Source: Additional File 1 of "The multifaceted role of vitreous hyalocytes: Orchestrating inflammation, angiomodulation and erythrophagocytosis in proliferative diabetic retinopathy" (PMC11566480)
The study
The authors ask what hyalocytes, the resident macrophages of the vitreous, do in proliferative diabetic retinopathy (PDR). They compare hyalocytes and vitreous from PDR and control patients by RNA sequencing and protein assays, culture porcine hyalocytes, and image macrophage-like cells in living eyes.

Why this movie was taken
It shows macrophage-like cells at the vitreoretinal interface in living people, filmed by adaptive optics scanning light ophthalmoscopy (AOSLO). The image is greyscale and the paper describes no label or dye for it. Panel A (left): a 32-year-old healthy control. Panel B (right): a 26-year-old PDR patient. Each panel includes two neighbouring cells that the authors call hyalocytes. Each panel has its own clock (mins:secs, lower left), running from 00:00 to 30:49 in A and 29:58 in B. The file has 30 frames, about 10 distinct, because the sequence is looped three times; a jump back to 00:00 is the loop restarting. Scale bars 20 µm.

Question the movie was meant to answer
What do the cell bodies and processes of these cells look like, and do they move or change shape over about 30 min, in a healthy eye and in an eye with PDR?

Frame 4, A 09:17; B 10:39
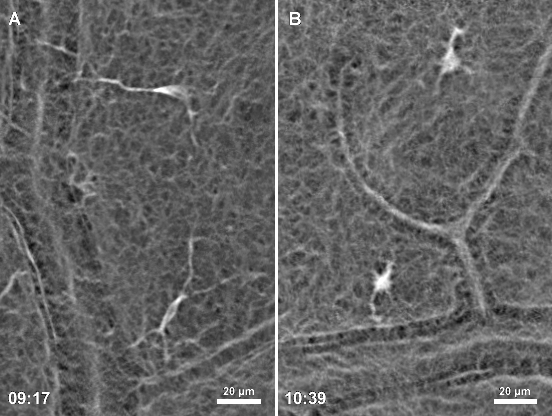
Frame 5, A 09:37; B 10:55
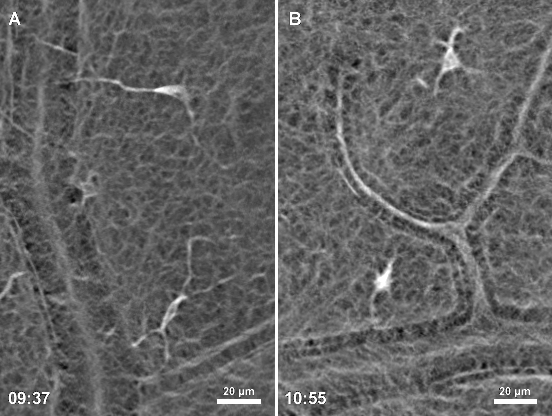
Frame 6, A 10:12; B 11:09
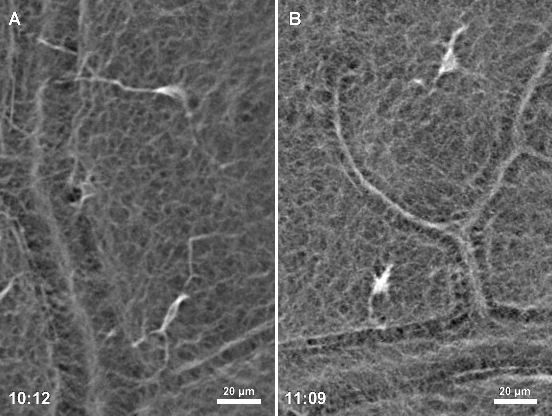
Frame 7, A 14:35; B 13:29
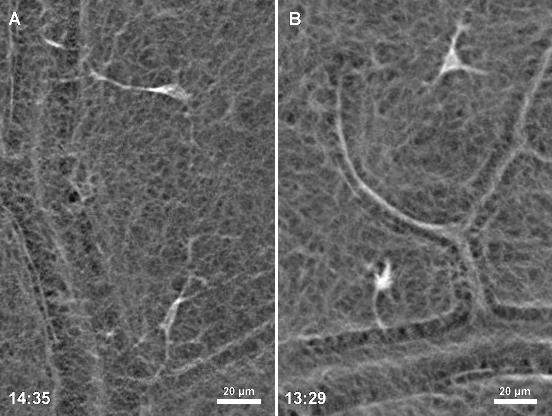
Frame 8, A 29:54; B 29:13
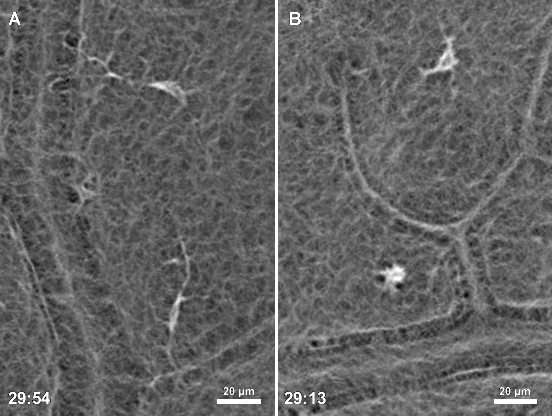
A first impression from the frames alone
A vessel-reaching process is withdrawn and the cell becomes a knobbly, armless body. Seen: a process about 18 µm long runs from the cell to the edge of the wider vessel at 10:39-13:29, with a foot-like end in some views. At 29:13, 29:36 and 29:58 neither it nor the upper arm is visible, although focus differs among these views. Inference: the cell probably let go of a perivascular site and changed from a branched to a lobed form. This would mean that a compact shape in PDR can be a state reached within minutes, so single snapshots could misclassify cells as activated or resting.

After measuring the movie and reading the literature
Eye immune cell loses its vessel-reaching arm
In one living eye with diabetic retinopathy, one immune cell that showed a thin arm reaching toward a blood vessel in all seven views of the first 13 minutes showed none in three views at 29-30 minutes, when its body was rounder and about 5 µm to the side.

Four tests that the full claim needs cannot be run here: a focal stack, a vessel-wall label, frames inside the 13:29-29:13 gap, and an activation marker. A fifth, body solidity, came out against a branched-to-lobed change. What follows is one event in one cell, 1 of 2 in the diabetic eye and 1 of 4 in the movie.

The cell lies about 22 µm from a wider vessel. In four views from 10:39 to 13:29 a thin process runs from it to the vessel's edge, with contrast above every background path tested. The first reader began there, but a fainter process is already present in the three views of the first 65 seconds, although one fails the continuity score. So it is present in 7 of 7 early and middle views. At 29:13-29:58 it is absent in 3 of 3, both below the cell and along its old track. Artificial lines of similar brightness were mostly recovered in two of those views but poorly in the last, and a thin remnant could be missed. The upper arm is gone and the body is rounder than at mid times, though it was almost as round at 00:00. After correction for local tissue shift the body has moved about 5 µm, mostly along the vessel: its distance to the wall hardly changes.

The simplest reading is real motility: the process was withdrawn and the body shifted. Focus alone is the main rival, and a replacement cell cannot be strictly excluded. Contact with the vessel is only overlap in a flat image, so 'letting go' is untested.

Nor is such remodelling shown to be special to disease. The lower healthy cell also redirects processes and turns its body, while the other diabetic cell keeps its arms. This sits poorly with the paper's contrast of amoeboid diabetic cells with quiescent healthy ones, drawn from one patient each. For this one cell a snapshot would depend on when it was taken; how common that is was not measured.

Figure 2 B2-B5 pictures the event, and its caption speaks of moving bodies and processes, but no passage read describes it. Additional File 2 is unrelated. A review that I opened already reports human hyalocytes extending and retracting projections within minutes, at speeds that make about 0.34 µm/min unremarkable. The likely closest primary study could not be opened. What is left as new is a single described instance of known behaviour.

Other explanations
1) Focus or depth: the process lies at another depth late. For: focus differs and there is no stack; the cell may have tilted. Against: 0 of 3 late views show it; the body moved; background texture in frames 8-9 is close to frames 1 and 7. About 17% as sole cause.
2) A different cell at 29:13. For: 15.7 min gap, mid-late overlap 0.01-0.16, changed shape. Against: only one such cell is in the crop in every view, the centres are about 5 µm apart, and peak brightness is similar (229-251 against 254-255). About 5%.
3) Registration or eye-motion warping. Against: local tissue shift at the cell is only 1.4-2.3 px in late frames, and the displacement remains 4.5-5.3 µm after correction; warping does not erase a line. Under 2%.
4) A nerve-fibre or tissue strand, not a process. Against: it joins the body and changes course between frames, and is absent late. Under 3%.
5) Specific release from the vessel with a branched-to-amoeboid switch (a stronger form of the main explanation). Against: no contact test; solidity unchanged; compact body at 00:00; distance to the vessel nearly constant. About 10%.

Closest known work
Nearest opened: PMC11377362 (hyalocyte review, passages). Same: hyalocytes in living human eyes extend and retract projections within a few minutes, with speeds of 0.23 ± 0.29, maximum 2.0 µm/min. Differs: the passages read describe no single cell losing a vessel-reaching process, and retraction to an amoeboid shape is described for microglia over hours to days after injury. Left as new: only one described instance in a PDR eye.
PMC11566480 (source, passages and Fig. 2): same event pictured, not described in the passages read.
PMC7556865 (mouse label-free AOSLO, passages): process retraction in a tissue-resident myeloid cell; other species.
PMC12834827 (review, passages): human macrophage and hyalocyte motion has been tracked (Hammer, Kurokawa, Rui).
Not openable: PMC8973177 (Migacz 2022, probably the closest primary study), PMC7720180 (Hammer 2020), PMC7416910 (Castanos 2020). Priority therefore cannot be settled.

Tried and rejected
Looped frames as repeats (exact copies). Whole-field drift (best shift 0-2 px) and local warping as the cause. Solidity as proof of a shape switch (unchanged). Retreat from the vessel (distance nearly constant). Body overlap as proof of replacement or motion (noisy within 65 s). Fixed-track test alone (fails in frames 3 and 6). A first injection test gave no output; rerun as a check. The upper cell's apparent leftward drift was dropped as evidence, because its centroid includes changing arms. A PDR-specific reading was dropped because a healthy cell remodels too.

